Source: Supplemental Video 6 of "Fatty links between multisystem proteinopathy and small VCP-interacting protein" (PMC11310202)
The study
VCP is an ATPase mutated in multisystem proteinopathy, and many co-factors direct it around the cell. One is the small protein SVIP, whose N-terminus is predicted to carry fatty acids (myristate on glycine 2, palmitate on cysteines 4 and 7). The authors change these sites in cultured human HEK293T cells and examine where SVIP and VCP are found.

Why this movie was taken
It is the mutant half of a comparison with cells expressing wild-type SVIP. Living HEK293T cells were transfected with wild-type VCP tagged with GFP (green) and SVIP-mCherry (red) carrying G2A, glycine 2 replaced by alanine, at the predicted myristoylation site. This is the merged green and red view, a single panel; yellow or orange means both signals in the same pixels. The separate channels are Videos 4 and 5. Expression levels can differ between cells. Confocal microscopy; 10 frames, with no clock printed and no frame interval found in the text. Scale bar 10 µm.

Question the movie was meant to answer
Where are VCP and the G2A form of SVIP in living cells, do their signals coincide, and does either distribution change over time?

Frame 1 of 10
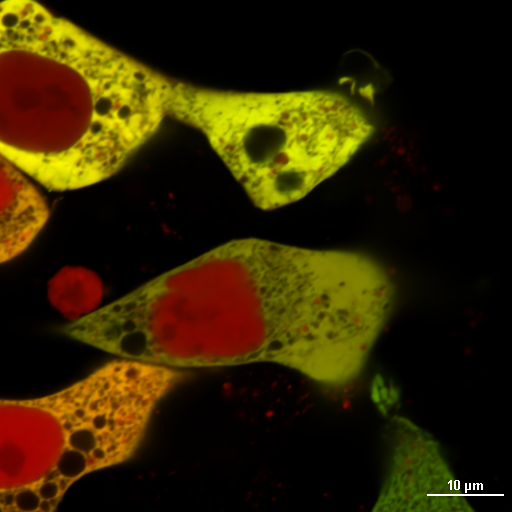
VCP is a hexameric ATPase that pulls ubiquitinated proteins from membranes and complexes, and co-factors such as SVIP help decide where it works. SVIP binds VCP through a short VCP-interacting motif. In HeLa cells, overexpressed wild-type SVIP draws VCP to the plasma membrane, foci and vacuoles, and G2A abolishes this [PMC3164199]; in fly muscle SVIP recruits VCP to lysosomes [PMC7820495]. G2A removes the myristate attachment site, so the test is whether SVIP leaves membranes and whether VCP's location changes with it.

Here SVIP-G2A behaves largely as a soluble protein. It fills the cytoplasm together with VCP-GFP, and no bright membrane outline stands out at the cell edge or around the vacuoles. Both proteins are excluded from round vacuoles and from fine thread-like organelles, probably mitochondria or ER. The nuclei separate them: SVIP-G2A fills the nucleoplasm, dimmer in patches that are probably nucleoli, while VCP-GFP is nearly absent. SVIP-mCherry is probably small enough to pass nuclear pores, whereas a GFP-tagged hexamer is not. Small cytoplasmic bodies exclude VCP-GFP more than SVIP-mCherry. Most hold no more SVIP signal than the cytosol around them, so they are VCP-poor rather than clearly SVIP-rich; they may be lysosomes, where mCherry resists acid better than GFP.

The SVIP-to-VCP ratio differs between cells, probably reflecting plasmid dose. Shared diffuse cytosol shows that the two occupy the same compartment, without showing that they bind.

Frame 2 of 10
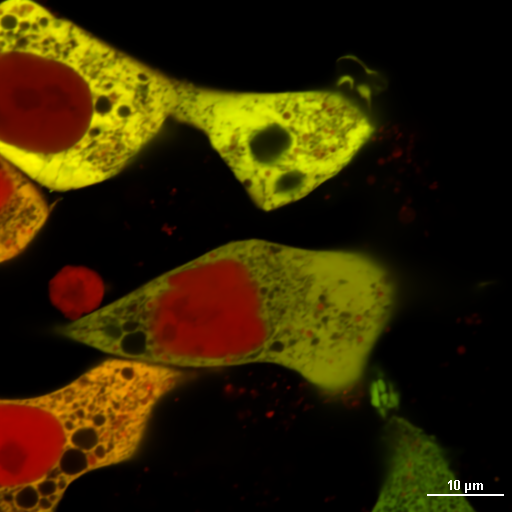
The cytoplasm is being stirred while the partitioning of the two proteins holds steady. In the brightest cell's triangular lobe, the large VCP-poor body that sat between the two vacuoles is no longer there, and smaller bodies occupy different positions. It may have been carried away, probably along microtubules, or have left the optical section. The larger vacuole has also shifted slightly and changed outline, and the thread-like organelles have rearranged.

VCP-GFP and SVIP-G2A still fill the cytosol around these moving compartments, with no new membrane rim, as expected of soluble proteins that diffuse rapidly into vacated space. SVIP-G2A remains in the nuclei and VCP-GFP remains largely excluded, so neither visibly redistributes.

SVIP-channel puncta in the seemingly empty spaces between cells also regroup. Unlike the bodies in the lobe, they clearly stand out above their surroundings in this channel. They may be lysosomes in cells with little or no diffuse reporter, holding residual mCherry or autofluorescent material, so signal in this channel need not be intact SVIP.

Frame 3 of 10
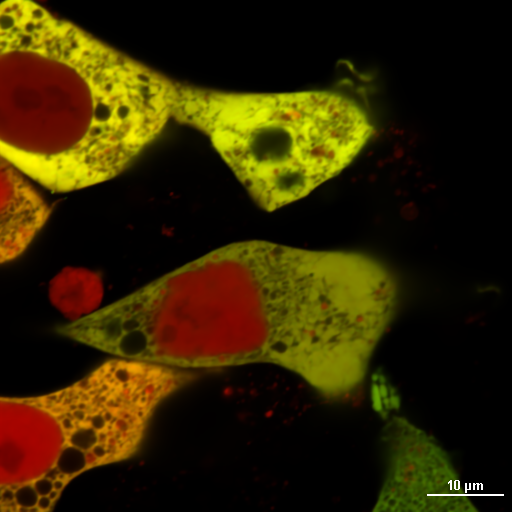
Organelles keep moving through a cytosol in which VCP-GFP and SVIP-G2A stay evenly mixed. In the central cell, thread-like organelles now reach further between two smooth areas at its broad end. Those areas hold few organelles yet carry both proteins strongly, which supports a soluble pool: a mainly membrane-bound SVIP should be depleted there.

In the bright triangular lobe, an elongated patch has appeared above the large vacuole. It has a dark, VCP-poor part touching a bright part where SVIP-G2A exceeds the nearby cytosol and VCP-GFP is not depleted. This bright part is the lobe's clearest case of local SVIP enrichment, perhaps a membrane cluster or a body above the plane. A separate cluster to the side contains less of both proteins than the cytosol, VCP-GFP most of all, so it gives no sign of SVIP recruiting VCP. Its members may be lysosomes meeting or merely lying close together, and acid could dim GFP inside them. The smaller vacuole looks smaller and less sharply bounded, having probably shrunk or shifted partly out of the optical section.

The nuclei still hold SVIP-G2A and largely exclude VCP-GFP, so this traffic has not altered their partitioning.

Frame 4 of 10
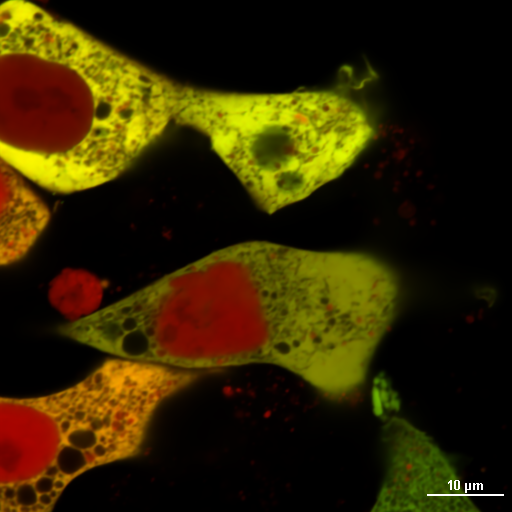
VCP-poor bodies keep changing partners among the vacuoles, while the VCP-GFP and SVIP-G2A cytosolic pools stay put. In the triangular lobe, the side cluster has dispersed, and separate bodies now lie against or over the edges of both vacuoles. If these bodies are lysosomes, they may be docking with the vacuoles, but they could simply lie above or below them. No fusion is visible. The patch above the large vacuole has become more compact and has lost its dark neighbour. It is about a quarter brighter than the nearby cytosol in SVIP-G2A, with VCP-GFP slightly lower, so this local SVIP enrichment brings no matching gain of VCP.

The large vacuole's border has become hazier in both signals, probably because it shifted along the optical axis, so the haze inside it is not evidence that VCP is entering. The smaller vacuole has not continued to shrink, which favours movement through the focal plane over real shrinkage.

Thin curled processes beside this lobe have changed shape and carry signal from both proteins, as expected if cytosol fills flexible protrusions. SVIP-G2A gains no membrane outline, and the nuclei still retain it while largely excluding VCP-GFP.

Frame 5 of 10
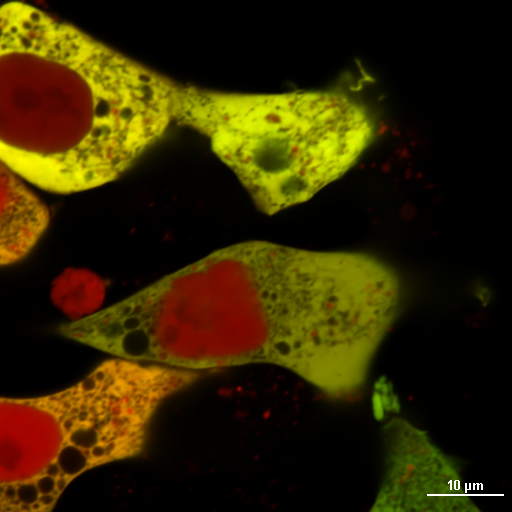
Membrane-bound compartments keep moving while the soluble pools hold their partitioning. In the triangular lobe, the SVIP-enriched patch is gone from its place, and a compact oval body now lies closer to the neck, above the large vacuole. The oval holds about 30% less SVIP signal than the cytosol around it and less than half as much VCP-GFP, so its content differs from the patch's. It is probably a different body that has moved or entered the optical section, again with no sign that VCP collects there, although acid quenching of GFP could contribute.

Small bodies remain distinct beside the large vacuole, so their earlier contact has not visibly led to fusion. The vacuole's lower edge has sharpened while its upper edge stays hazy, supporting a shift or tilt through the focal plane over VCP entry. At the lobe's outer tip, a brighter clump of SVIP-channel puncta with little VCP-GFP now lies against the cell edge; it may belong to a dim neighbour, and its brightening could be movement or focus.

The looped process beside the lobe has faded to a blur, probably out of focus, while its forked neighbour persists. SVIP-G2A still fills the nuclei, VCP-GFP remains largely outside, and no membrane outline forms.

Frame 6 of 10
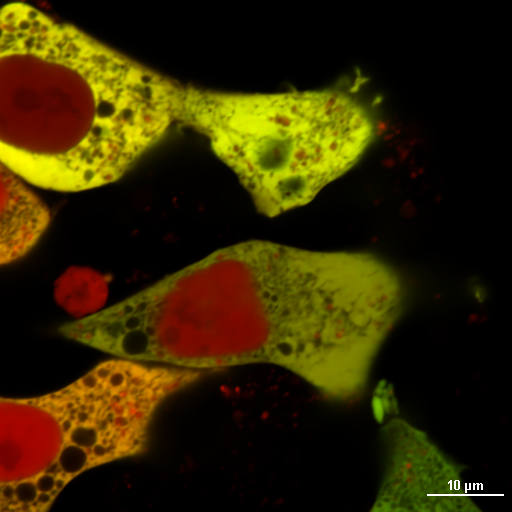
VCP-poor bodies are again meeting vacuoles, while the soluble VCP-GFP and SVIP-G2A pools stay where they were. In the triangular lobe, one body now lies within the outline of the large vacuole and another at the lower edge of the smaller one. If these are lysosomes, they could be docking or delivering content, but the large vacuole's hazy border makes overlap above or below it just as likely. Other bodies have gathered beside it, and the oval body near the neck now looks elongated and lobed, either two bodies in contact or one that has turned. All are poor in VCP-GFP, and those clear enough to judge hold somewhat less SVIP than the cytosol, so SVIP is retained in them rather than concentrated.

In the central cell, fine threads now cross parts of the smooth broad end, so these zones are open to organelles, probably ER or thin mitochondria. Both reporters stay strong around the threads without outlining them, which again fits SVIP-G2A being mostly soluble. The nuclei still hold SVIP-G2A and largely exclude VCP-GFP.

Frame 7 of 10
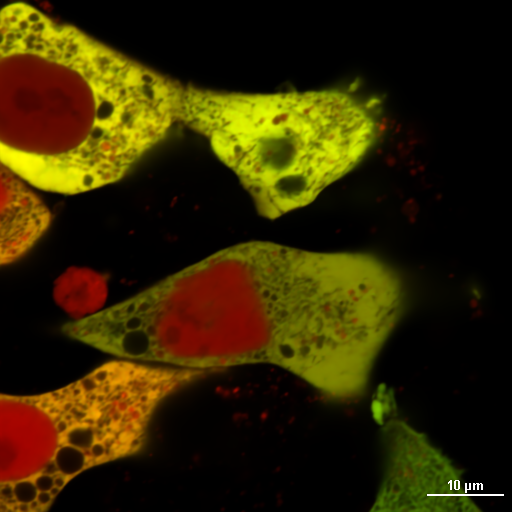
Some VCP-poor bodies stay paired while most of their neighbours disperse, and the soluble VCP-GFP and SVIP-G2A pools remain in place. In the triangular lobe, the lobed body near the neck now resolves into two rounded parts in contact, favouring a pair over one turned organelle. If they are lysosomes, they may be tethered, fusing or dividing; mixing of contents cannot be judged. Both parts hold less SVIP than the cytosol and much less VCP-GFP.

The group beside the large vacuole has largely left this plane, as has the body at the smaller vacuole's edge, so those encounters left no visible sign of lasting docking. One small spot still lies within the large vacuole's hazy outline. The smaller vacuole is again a broad, sharply bounded oval, further evidence that its earlier shrinkage was mostly movement through focus.

In the central cell, VCP-poor bodies and a small vacuole now occupy the broad end, so that organelle-poor zone admits larger compartments too. Neither reporter outlines them, and SVIP-G2A alone still fills the nuclei strongly.

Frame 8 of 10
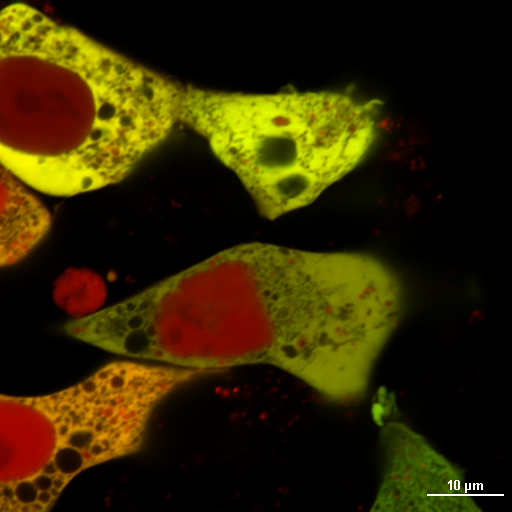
The paired VCP-poor bodies near the neck of the triangular lobe now appear as one smooth oval. If they are lysosomes, they may have fused, but one may have rotated behind the other or left the plane. VCP-GFP stays at less than half the surrounding level across the oval, so their contact has drawn in no visible VCP; SVIP is also below the cytosol, though less so.

The large vacuole is darker and more sharply bounded, and the body that lay within its outline is gone. This strengthens the view that its earlier haze was out-of-focus cytosol rather than VCP entering, and that the body was probably passing above or below it. Even with this clearer edge, SVIP-G2A forms no rim on the vacuole, as expected if most of it is unanchored.

In the central cell, several VCP-poor bodies now lie nearer the broad end's margin, probably through continued transport along microtubules. The nuclei still retain SVIP-G2A and largely exclude VCP-GFP, so partitioning is unchanged despite this organelle traffic.

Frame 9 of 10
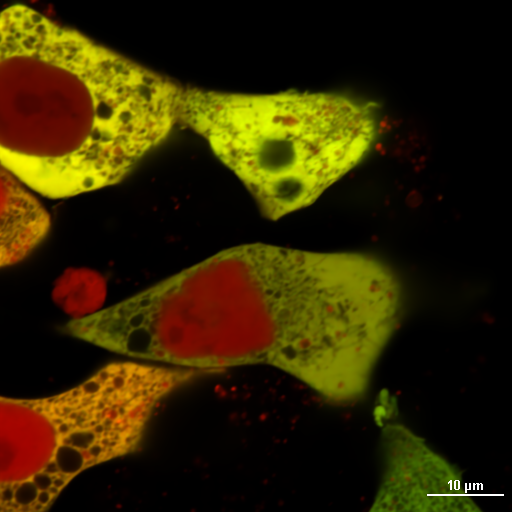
The VCP-poor body near the neck of the triangular lobe again has two parts, a small one touching a larger one. This makes fusion less likely: the pair probably rotated or left focus, although a second contact or a division would look similar. VCP-GFP remains low in both parts, and SVIP is modestly below the cytosol.

In the organelle-poor cytosol closer to the neck, a fine, straight thread about 2.5 µm long has appeared, with a small dark spot at one end. It excludes both reporters, so it is probably an ER tubule or thin mitochondrion stretched along a microtubule, and SVIP-G2A does not coat it. VCP-poor bodies have also reappeared beside the large vacuole, consistent with brief, repeated encounters. Against the lobe's outer margin, round bodies with strong SVIP-channel signal and little VCP-GFP stand out, either in this cell or in a dim neighbour. The curled processes there are reduced to a short stub, having withdrawn or left focus.

The smaller vacuole has narrowed and blurred again, as expected from movement through focus. SVIP-G2A still fills the nuclei and VCP-GFP stays largely outside, so neither distribution has shifted.

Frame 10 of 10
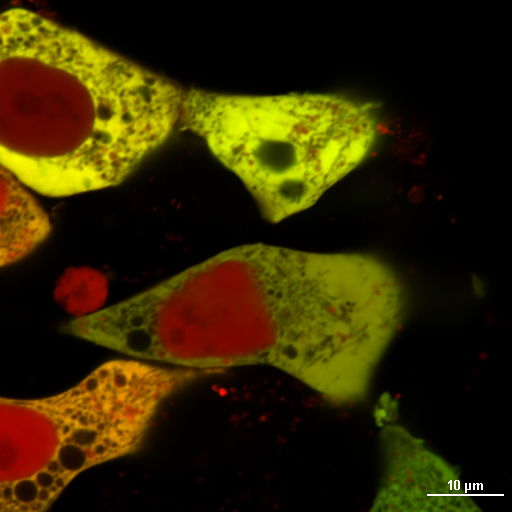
Organelle traffic continues to the end of the movie without redistributing VCP-GFP or SVIP-G2A. In the triangular lobe, the two-part VCP-poor body is gone from its former place, and an irregular one lies about 2 µm farther from the neck. If it is the same pair, it was probably carried there along microtubules, but its blurred parts cannot settle whether they fused. VCP-GFP remains low in it, and SVIP is also below the surrounding cytosol.

The straight thread near the neck has vanished, leaving smoother cytosol crossed by faint, fine lines. An ER tubule or mitochondrion may have retracted, moved or left focus, and both soluble reporters occupy the space.

Across all ten frames, SVIP-G2A shares the cytosol with VCP-GFP but alone fills the nuclei, and it forms no clear membrane rim. In the wild-type movie both proteins mark bright rings around vesicles, so the missing rims fit lost myristate anchoring. Wild-type SVIP-mCherry also enters the nucleus there, so nuclear signal alone is not a sign of G2A. Overlap cannot establish binding, and a steady distribution does not mean that individual molecules are immobile.

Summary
VCP is a hexameric ATPase that extracts ubiquitinated proteins, and co-factors such as SVIP help place it. In HeLa cells, wild-type SVIP moves VCP to membranes and vacuoles, and G2A abolishes this [PMC3164199]. Here SVIP-G2A behaves mainly as a soluble protein: from frame 1 to frame 10 it shares the cytosol with VCP-GFP and also fills the nuclei, which VCP-GFP scarcely enters. Neither protein outlines the cell edge or the vacuoles.

Organelles move through this steady background. Bodies in the triangular lobe, perhaps lysosomes, exclude VCP-GFP more than SVIP; most hold less SVIP than the cytosol, so they only look SVIP-rich in the merged view. One patch, in frames 3–4, is truly SVIP-enriched without a matching gain of VCP. Bodies overlap the large vacuole in frame 6. Near the neck, two parts in contact in frame 7 look like one oval in frame 8 but two again in frame 9, so fusion is not established. The vacuoles' changing borders probably reflect movement through focus. From frame 5, SVIP-channel puncta are brighter at the lobe's tip, and its curled processes are a stub by frame 9. No frame interval is given, so rates are unknown.

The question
The movie answers it partly. VCP-GFP and SVIP-G2A signals coincide in the cytosol in every frame, at ratios that differ between cells. They separate in the nuclei, where VCP-GFP is only about 5–13% of its cytosolic level while SVIP-mCherry is 55–115%, and in VCP-poor bodies and the puncta between cells. Frames 1 and 10 show the same partitioning, so neither distribution changes at the cell scale; only organelles and protrusions do.

In the paper's wild-type movie both proteins mark bright rings around vesicles, absent here, which supports loss of membrane anchoring. But that field centres on one cell, and its nucleus also holds SVIP-mCherry, at about 60% of cytosol, so nuclear entry is not specific to G2A. Overlap does not prove binding, and bright diffuse cytosol could hide a small membrane-bound pool. Some nuclear signal could be cleaved mCherry.

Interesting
1. Nuclear SVIP may depend on how much VCP is available. The brightest cell, rich in VCP-GFP, has a nuclear-to-cytosolic SVIP ratio near 0.55; the cell with more SVIP than VCP has about 1.0. In the G2A LysoTracker movie, a VCP-dominated cell has about 0.15 and an SVIP-dominated one about 0.7. Cytosolic VCP may bind and retain SVIP, but the central cell, with balanced signals, reaches 1.1, so confidence is low. Endogenous VCP is nuclear as well as cytoplasmic [PMC3164199], so the tag or overexpression may also restrict VCP. Plot nuclear SVIP against VCP dose, with a VCP-binding-deficient SVIP and blots for free mCherry.

2. Several cells carry large vacuoles throughout. SVIP overexpression causes vacuolation in other work [PMC3164199], so G2A may not abolish this effect, but transfection stress or VCP overload is equally possible. Similar vacuoles in the G2A LysoTracker movie look unstained, arguing against acidic lysosomes, whereas many SVIP-channel puncta there carry LysoTracker. Count vacuoles against reporter level in mCherry-only, wild-type and G2A cells, with ER and endosome markers.

3. A round body about 7 µm across, beside the central cell's tip, keeps strong SVIP-channel signal with little VCP-GFP in all frames. It may be a dying cell's remnant, a nucleus-containing fragment or autofluorescent debris. Its persistence is certain, its identity unknown. DNA dye, annexin V, z-stacks and untransfected controls would distinguish these.

